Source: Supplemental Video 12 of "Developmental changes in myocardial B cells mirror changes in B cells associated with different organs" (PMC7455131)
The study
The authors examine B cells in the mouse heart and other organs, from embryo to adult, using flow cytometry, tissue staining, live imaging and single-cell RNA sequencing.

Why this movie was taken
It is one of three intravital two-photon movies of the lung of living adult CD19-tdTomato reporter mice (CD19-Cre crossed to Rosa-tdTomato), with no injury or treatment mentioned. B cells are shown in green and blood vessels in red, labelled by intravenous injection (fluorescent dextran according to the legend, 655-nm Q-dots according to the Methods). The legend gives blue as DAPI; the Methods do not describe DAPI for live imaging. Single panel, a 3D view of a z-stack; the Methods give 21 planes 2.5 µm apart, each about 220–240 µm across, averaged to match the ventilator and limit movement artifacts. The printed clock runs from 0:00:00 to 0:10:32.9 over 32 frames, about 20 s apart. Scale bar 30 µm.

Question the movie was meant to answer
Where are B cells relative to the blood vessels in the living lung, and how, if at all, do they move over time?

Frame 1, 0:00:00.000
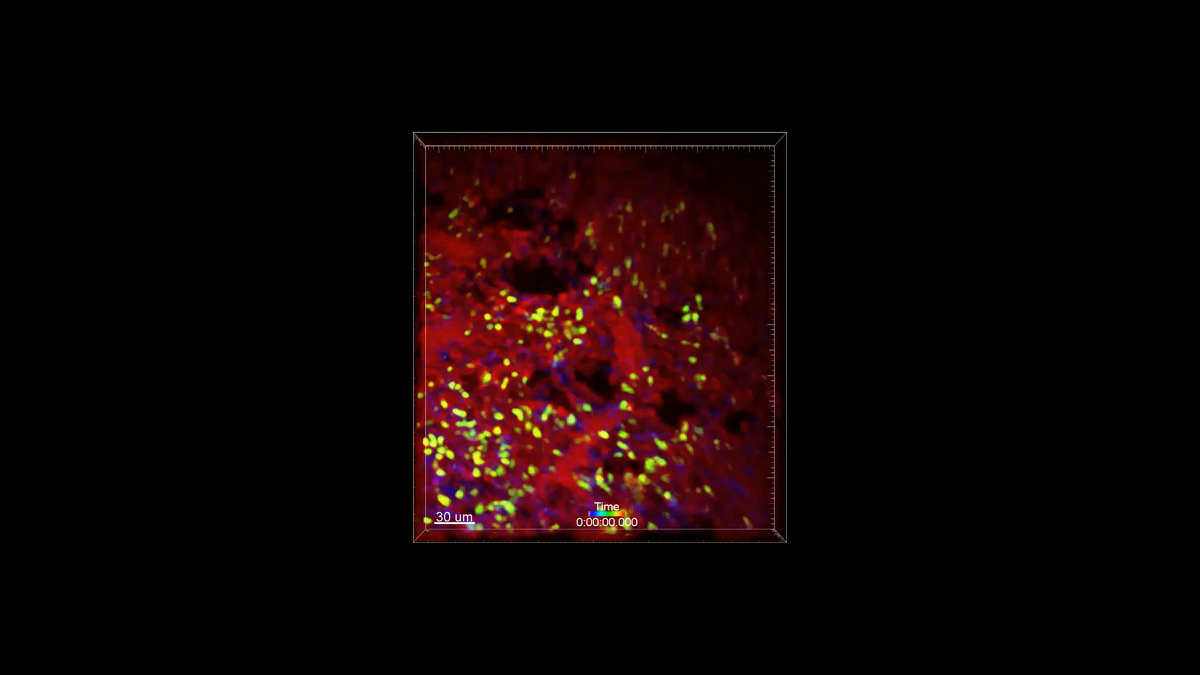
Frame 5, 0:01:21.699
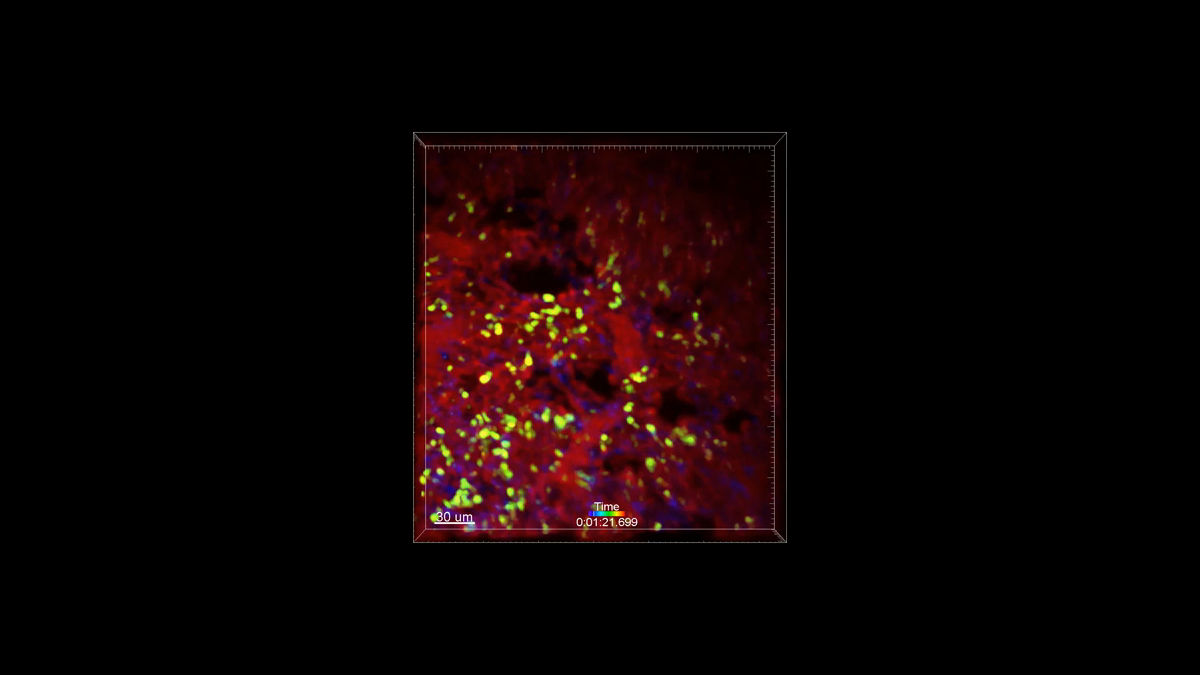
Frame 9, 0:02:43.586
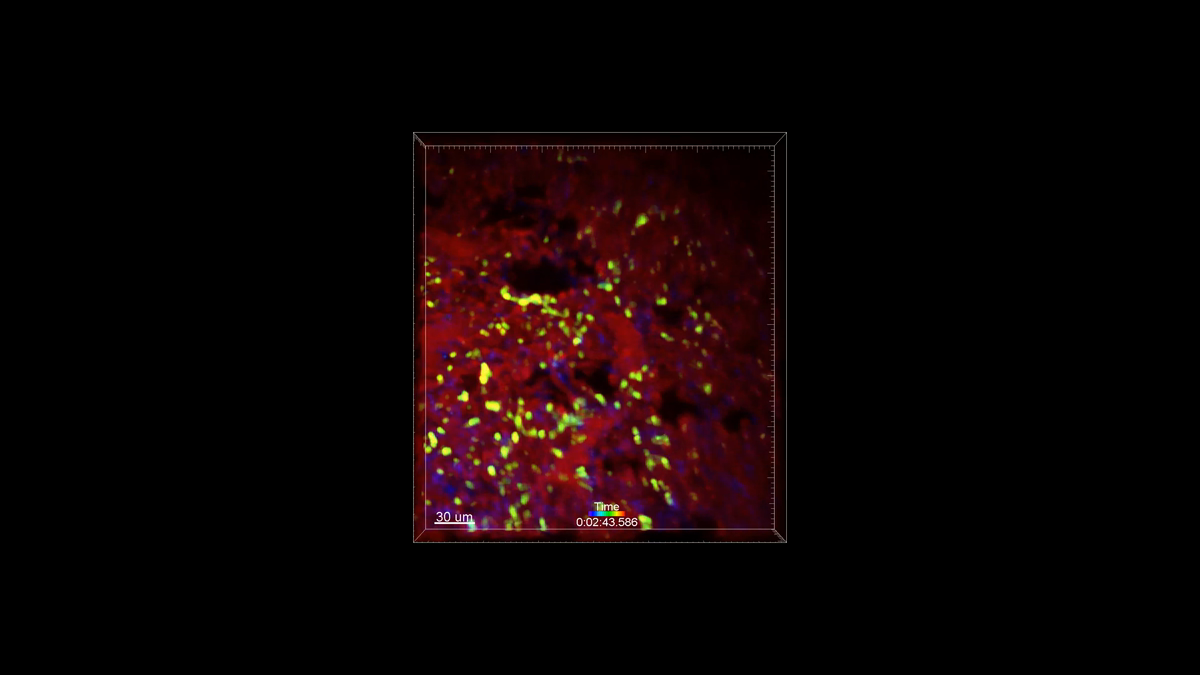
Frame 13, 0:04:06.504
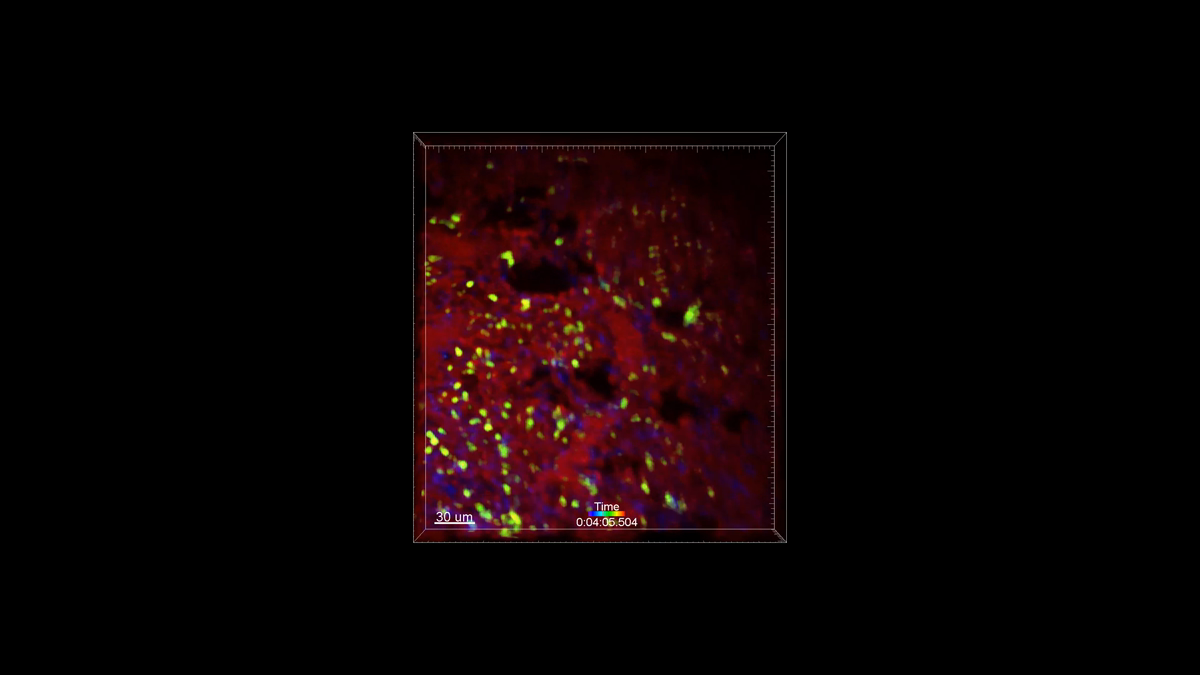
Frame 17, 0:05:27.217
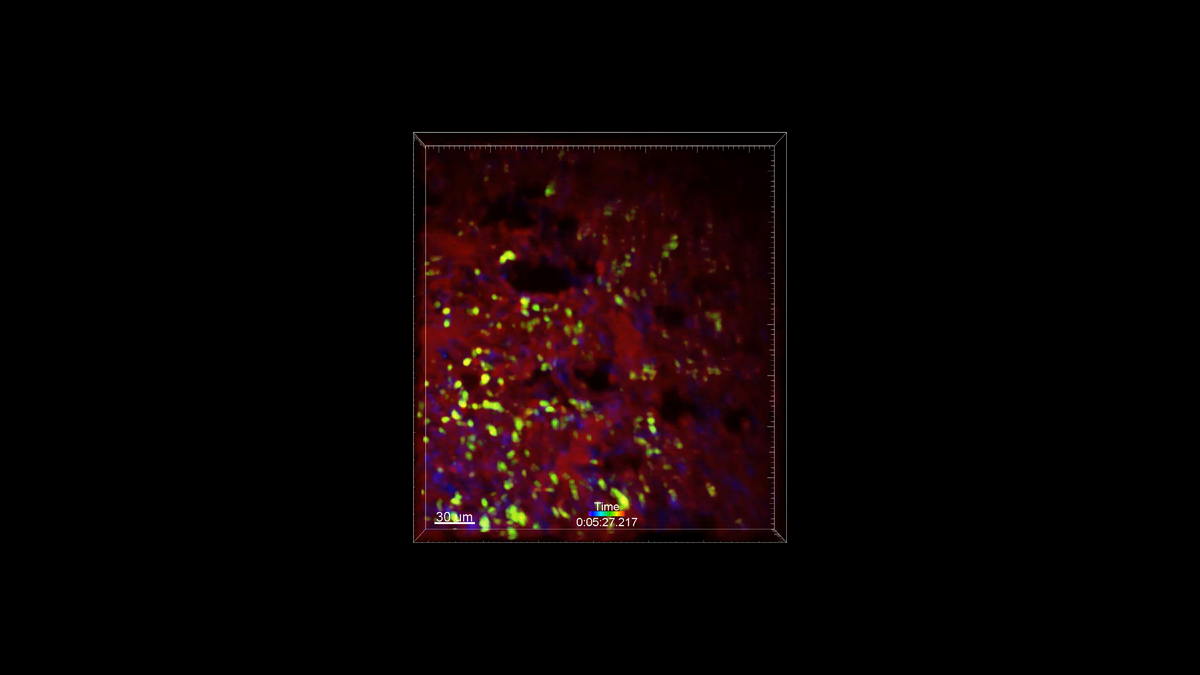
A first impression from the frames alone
B cells appear far more concentrated here than circulating blood could supply. Well over a hundred bright B cells are visible at once. If the stack is as stated (about 220-240 µm wide and about 50 µm deep), the volume is only about 0.003 µl. Mouse blood typically carries a few thousand B cells per µl, so even a volume made entirely of blood would hold only about ten or so. The excess is therefore probably more than tenfold (inference from established blood counts). This points to a large marginated B-cell pool in an uninjured lung that still exchanges quickly. A pool that is both large and fast-exchanging could affect blood B-cell counts and the antigens B cells meet.

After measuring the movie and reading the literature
Lung tissue holds more B cells than blood
In the living mouse lung, labelled B cells are packed several times more densely than an assumed normal blood count could supply; about a third are still in place 20 seconds later, which fits the known habit of lymphocytes of lingering in lung vessels.

What could not be tested comes first. There is no blood count from this mouse, no intravascular label, no reporter-negative lung and no unbiased field. So the cause of the high density is inferred.

The density itself is there. In 32 of 32 frames I find 99-155 lymphocyte-sized or smaller bodies, median 133. The drawn box is about 0.003-0.004 µl. Filled with nothing but blood at an assumed 4,000 B cells per µl, it would hold 9-17. The median excess is therefore about 8-14 times. That figure is soft: the strictest threshold leaves about 53 bodies, an excess of 3-6 times, and with a high blood count little more than 1.6-3 times. An excess is supported; 'more than tenfold' is only one possible value.

A stack is not a snapshot, so one drifting cell could be caught repeatedly. About 44 bodies more than chance stay put for 20 s, and 32 per frame belong to tracks of five frames or more against none in the null. These retained bodies alone exceed 9-17, though not a high-count blood supply. After twenty frames only about 13 remain, and in Video 11 only about 3, so few stay for minutes. Cells show no surplus of close neighbours, but this test would reliably see only about 30% duplicates within 6-23 µm. Some inflation by moving cells is likely.

The density repeats in 3 of 3 other lung movies. Video 13, at 0.39 s per frame, shows about 198 bodies, in a region described as having stopped or slow cells. Video 10 is the best check: the lung was flushed and cut at 10 µm, and one field holds six nucleated reporter cells, about 34,000 per µl with range 12,000-74,000. One liver and one heart stack are sparser. Authors chose every field.

Margination in lung vessels is the best reading, at about 70%. Slow flow under the lung window is not excluded, and exchange speed, blood-count effects and antigen encounter are untested.

The paper already reports mainly intravascular lung B cells, some paused, in a large unappreciated population, and shows stills in Fig. 6C without counts. The nearest opened work models rat lymphocytes and sends 78% of those leaving blood to the lung for about half a minute, citing a 1987 paper on a selective lung pool. What is left as new is a rough density for mouse B cells.

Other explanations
1. Moving cells imaged in several planes (10% as the whole cause, likely as a part). For: stack takes 10-20 s; dot chains are visible in frames 4 and 14; the ghost test misses jumps outside 6-23 µm. Against: no neighbour surplus, retained bodies, near-instantaneous Video 13. An in-plane mover appears in at most about 4-5 planes (inference).
2. Slow flow or stasis from lung window, anaesthesia or ventilation (20-25% as a major contributor). For: few open airspaces; stopped cells in Video 13. Against: perfused fixed lung is as dense; stasis alone would not concentrate B cells over red cells. Not excluded.
3. Bodies partly not B cells, or fragments (10-15%). For: small median size and no reporter-negative movie. Against: nucleated tdTomato cells in Video 10.
4. Local extravascular B-cell cluster (5-10%). Against: spread through the field and largely replaced over time; paper's staining is mainly intravascular.
5. Wrong volume or unusually high blood count (about 5% as the whole cause): even largest box with 8,000/µl leaves about 2.8x at the median count, but little excess at the strictest threshold.

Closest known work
Nearest opened: PMC4022467. Rat thoracic-duct lymphocytes, modelled: 78% of cells leaving blood go to lung, residence 0.46 min; rates 1.83 in and 2.17 out imply a lung pool about 0.84 of the blood pool (my arithmetic). Same: large fast pool in uninjured animals. Differs: rat, mixed and mostly T cells, no imaging. It cites Pabst 1987, 'Evidence of a selective major vascular marginal pool of lymphocytes in the lung' (not opened).
PMC7455131 (source, opened): same movies, paused intravascular B cells; no density.
PMC4593833 (passages opened): mouse lung marginated leukocytes survive perfusion; passages returned concern neutrophils and monocytes.
PMC8089477 (passages opened): lung-marginated neutrophils; CD19 only for exclusion.
PMC13597352 (abstract only): perfusion does not remove the marginated pool.
From memory, not found by checks: Podstawka et al. 2021, marginating transitional B cells in lung capillaries.
Left as new: only a rough B-cell density per volume of mouse lung.

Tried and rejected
Overlay counted as cells: median falls from 142.5 to 133.5. Chance as cause of persistence: 6 of 50. Ghost duplicates: none seen, but sensitivity is about 30%. Large box error: insufficient alone. Red mean falls 47% (14.8 to 7.9) while object count is level, so blood fraction was not estimated. Scale-bar script failed; rerun recovered only the lung bar, so no liver or heart density is given. PMC3328189 could not be opened. Withdrawn from my first draft: 'more than 10% duplicates would be visible' and the whole-lung scaling.

